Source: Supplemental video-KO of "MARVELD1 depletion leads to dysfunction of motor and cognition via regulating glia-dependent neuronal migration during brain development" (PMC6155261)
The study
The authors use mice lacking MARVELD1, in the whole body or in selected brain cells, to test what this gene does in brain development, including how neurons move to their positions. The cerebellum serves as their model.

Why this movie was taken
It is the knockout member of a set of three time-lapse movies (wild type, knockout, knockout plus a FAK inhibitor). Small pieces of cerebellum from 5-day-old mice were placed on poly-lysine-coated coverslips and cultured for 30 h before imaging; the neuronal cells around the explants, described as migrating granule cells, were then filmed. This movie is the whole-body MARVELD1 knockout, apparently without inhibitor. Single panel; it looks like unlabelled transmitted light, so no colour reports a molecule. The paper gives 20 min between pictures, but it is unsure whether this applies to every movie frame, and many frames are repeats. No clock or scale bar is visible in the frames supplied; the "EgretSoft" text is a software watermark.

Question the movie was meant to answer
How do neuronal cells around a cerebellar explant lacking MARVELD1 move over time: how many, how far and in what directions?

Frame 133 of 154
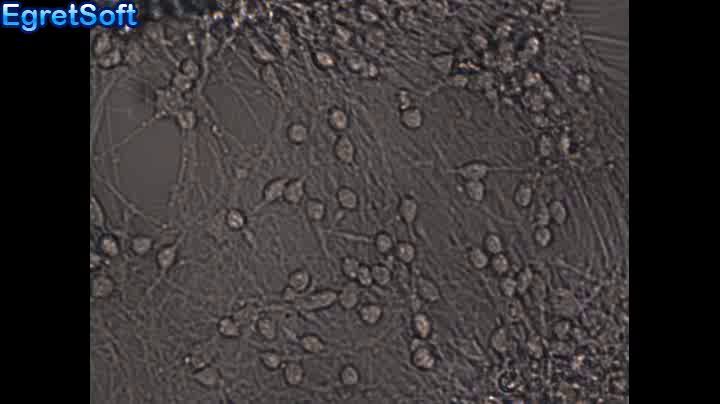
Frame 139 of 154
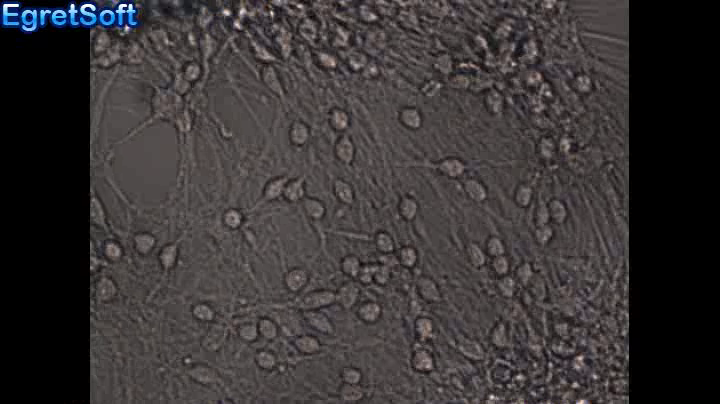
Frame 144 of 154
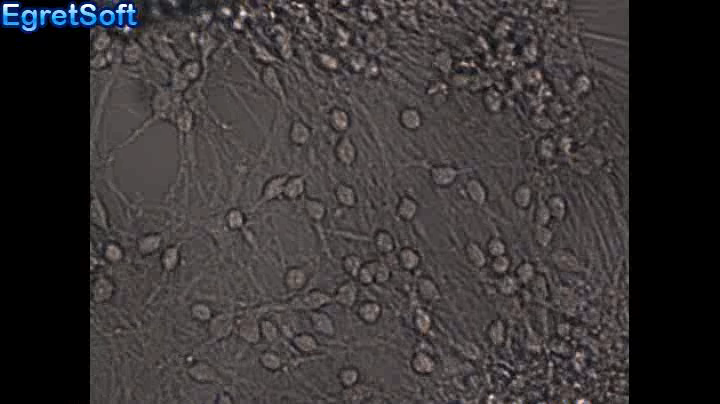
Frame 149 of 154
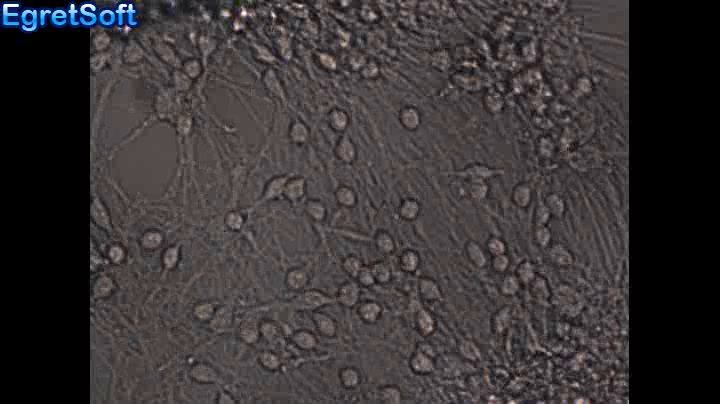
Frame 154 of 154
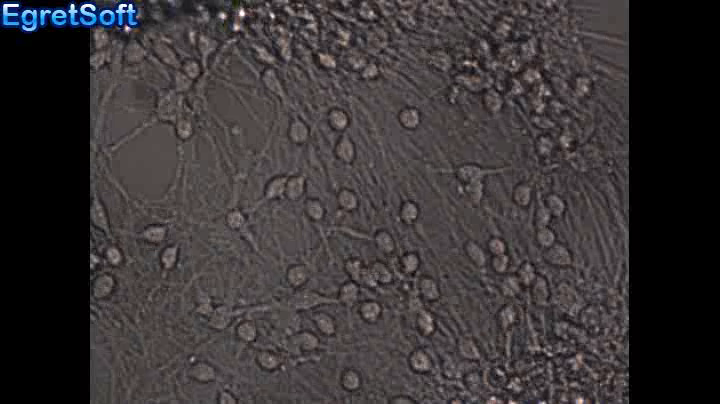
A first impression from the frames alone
A soma shuttles back and forth between two long, opposed processes. Seen: by 133 the cell has a process at each end. Its soma slides away from its neighbour by 139, returns about one and a half cell lengths by 149, and ends at 154 with both processes still out. The processes extend well beyond the path of the soma. Established: migrating granule cells can carry a leading and a trailing process, and cerebellar interneurons sometimes reverse. Inference: the two processes may act as one persistent rail, so that changing direction means switching traction or motor balance rather than building a new front. Such shuttling would give high activity with little net travel, which endpoint distance measurements would miss.

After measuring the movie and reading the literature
A young brain cell goes back and forth
In a film of cerebellar tissue lacking MARVELD1, one small neuron-like cell with a process at each end slid its body about one and a half cell lengths one way and then back; whether its processes stay fixed like a rail or are rebuilt could not be settled.

What cannot be tested comes first. Whether the two processes are a constant rail, what drives the reversals, and whether the knockout matters are all open: the cells are unlabelled, sampled once per picture, and there is no time-matched wild type.

What is seen is one cell (1 of 1 indicated) moving back and forth. The file holds a new picture only every fifth frame, so frames 133–154 hold six pictures, about 100 minutes if the paper's interval applies. The soma sat left of a stationary neighbour at frames 108–118 (x about 445), lay above it by 133 (x 477), slid left by 148 (x 445), returned by 153 (x 481) and ended at x 472. With a soma about 20 px long, each excursion is about one and a half cell lengths; drift is under 0.6 px. Only one mover is present in each picture, so an exchange is unlikely, although the return was not sampled.

The cell has a process at each end. A horizontal filter suggested that the right one fell below detection at 145. A tilt-tolerant filter did not agree: it halved from 133 but stayed just above the limit throughout. On the left, the far signal was weak at 133, clear at 138–148 and lost after the return in both measures, without a general loss of sharpness. This slightly favours remodelling with the direction of travel, an inference, but a lasting pair of processes remains possible.

In the knockout movie, 2 of 10 automatically flagged tracks were real excursions, this cell and one without visible opposed processes; in the inhibitor movie 0 of 5 were. This is not a rate comparison, since the inhibitor cells scarcely move, and wild-type cells are almost still in a film of unknown time base.

The paper reports less oriented migration in the knockout but shows counts, zones and one forward-moving example. Reversal is known: cerebellar basket/stellate cells occasionally reverse, bipolar interneurons around explants glide forwards and backwards, granule-cell nuclei step backwards, and reversal by choosing a new leading process is described. What is left is a measured example of a known behaviour. That endpoint distances would miss it is true for this cell: about 110 px of path gave about 29 px of net travel.

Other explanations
(a) Persistent two-process rail with only traction or motor balance switching, as first proposed: about 35% as a description of lasting processes; the motor or traction part is untested. For: right process above the null in all six pictures, both processes at the end, quick return along nearly the same line. Against: far left signal lost at 153–154 in both filters. The decisive test, labelled cells at 1–2 min, cannot be run here.
(b) Soma slides on other cells' neurites or is tethered to its neighbour: about 10%. For: contact with the neighbour from 108, return to it twice, processes unlabelled. Against: no line on the right before arrival and it shifts with the cell.
(c) Two somata exchanging places: about 4%. For: the return fills a single unsampled interval. Against: no second soma before or after.
(d) Drift, repeat or codec artefact making the soma move: about 1%; drift under 0.6 px v 32 px.
Effect of MARVELD1 loss: not testable; one clear cell, no time-matched wild type.

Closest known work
Nearest: PMC5483635 (opened), review: basket/stellate cells migrate tangentially in postnatal cerebellum "with occasional reversal of the direction of migration". Same: reversal in a candidate cell type and age. Differs: in tissue; the passage does not describe the two processes.
PMC4522564 (opened): cortical MGE interneurons around explants on laminin are bipolar and show "small amplitude forwards and backwards gliding movements"; reversals on N-cadherin limit spread. Differs: cell type, substrate.
PMC11310688 (opened): granule cell nuclei make frequent backward steps; opposing kinesin-1 and dynein. Differs: small steps, 30 s sampling.
PMC10695954 (opened): polarity reversal when a new leading process is chosen and the old retracts.
PMC3522601 (opened): nucleus travels along bipolar Schwann cell processes; it lists Guan 2007, slit-2-induced reversal (not opened).
Left as new: only an example in a MARVELD1 knockout explant, with the soma path measured.

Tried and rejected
My first reading, that the right process falls below detection at frame 145 and so argues against a rail, failed with a tilt-tolerant filter and is withdrawn. Its null windows contain cells, so its limits are rough. Tracking with a 25 px link limit missed the target, so its counts are not used. At 36 px, 10 knockout flags v 5 inhibitor flags shrink by eye to 2 v 0: the rest are identity swaps, or are unreadable or unclear in dense areas; not a rate comparison. Extra 25 px flags checked: main (248,325) is different cells passing, four inhibitor sites show no excursion. Wild-type tracking is uninformative. Exact process lengths at 149–154 and micron values not given.

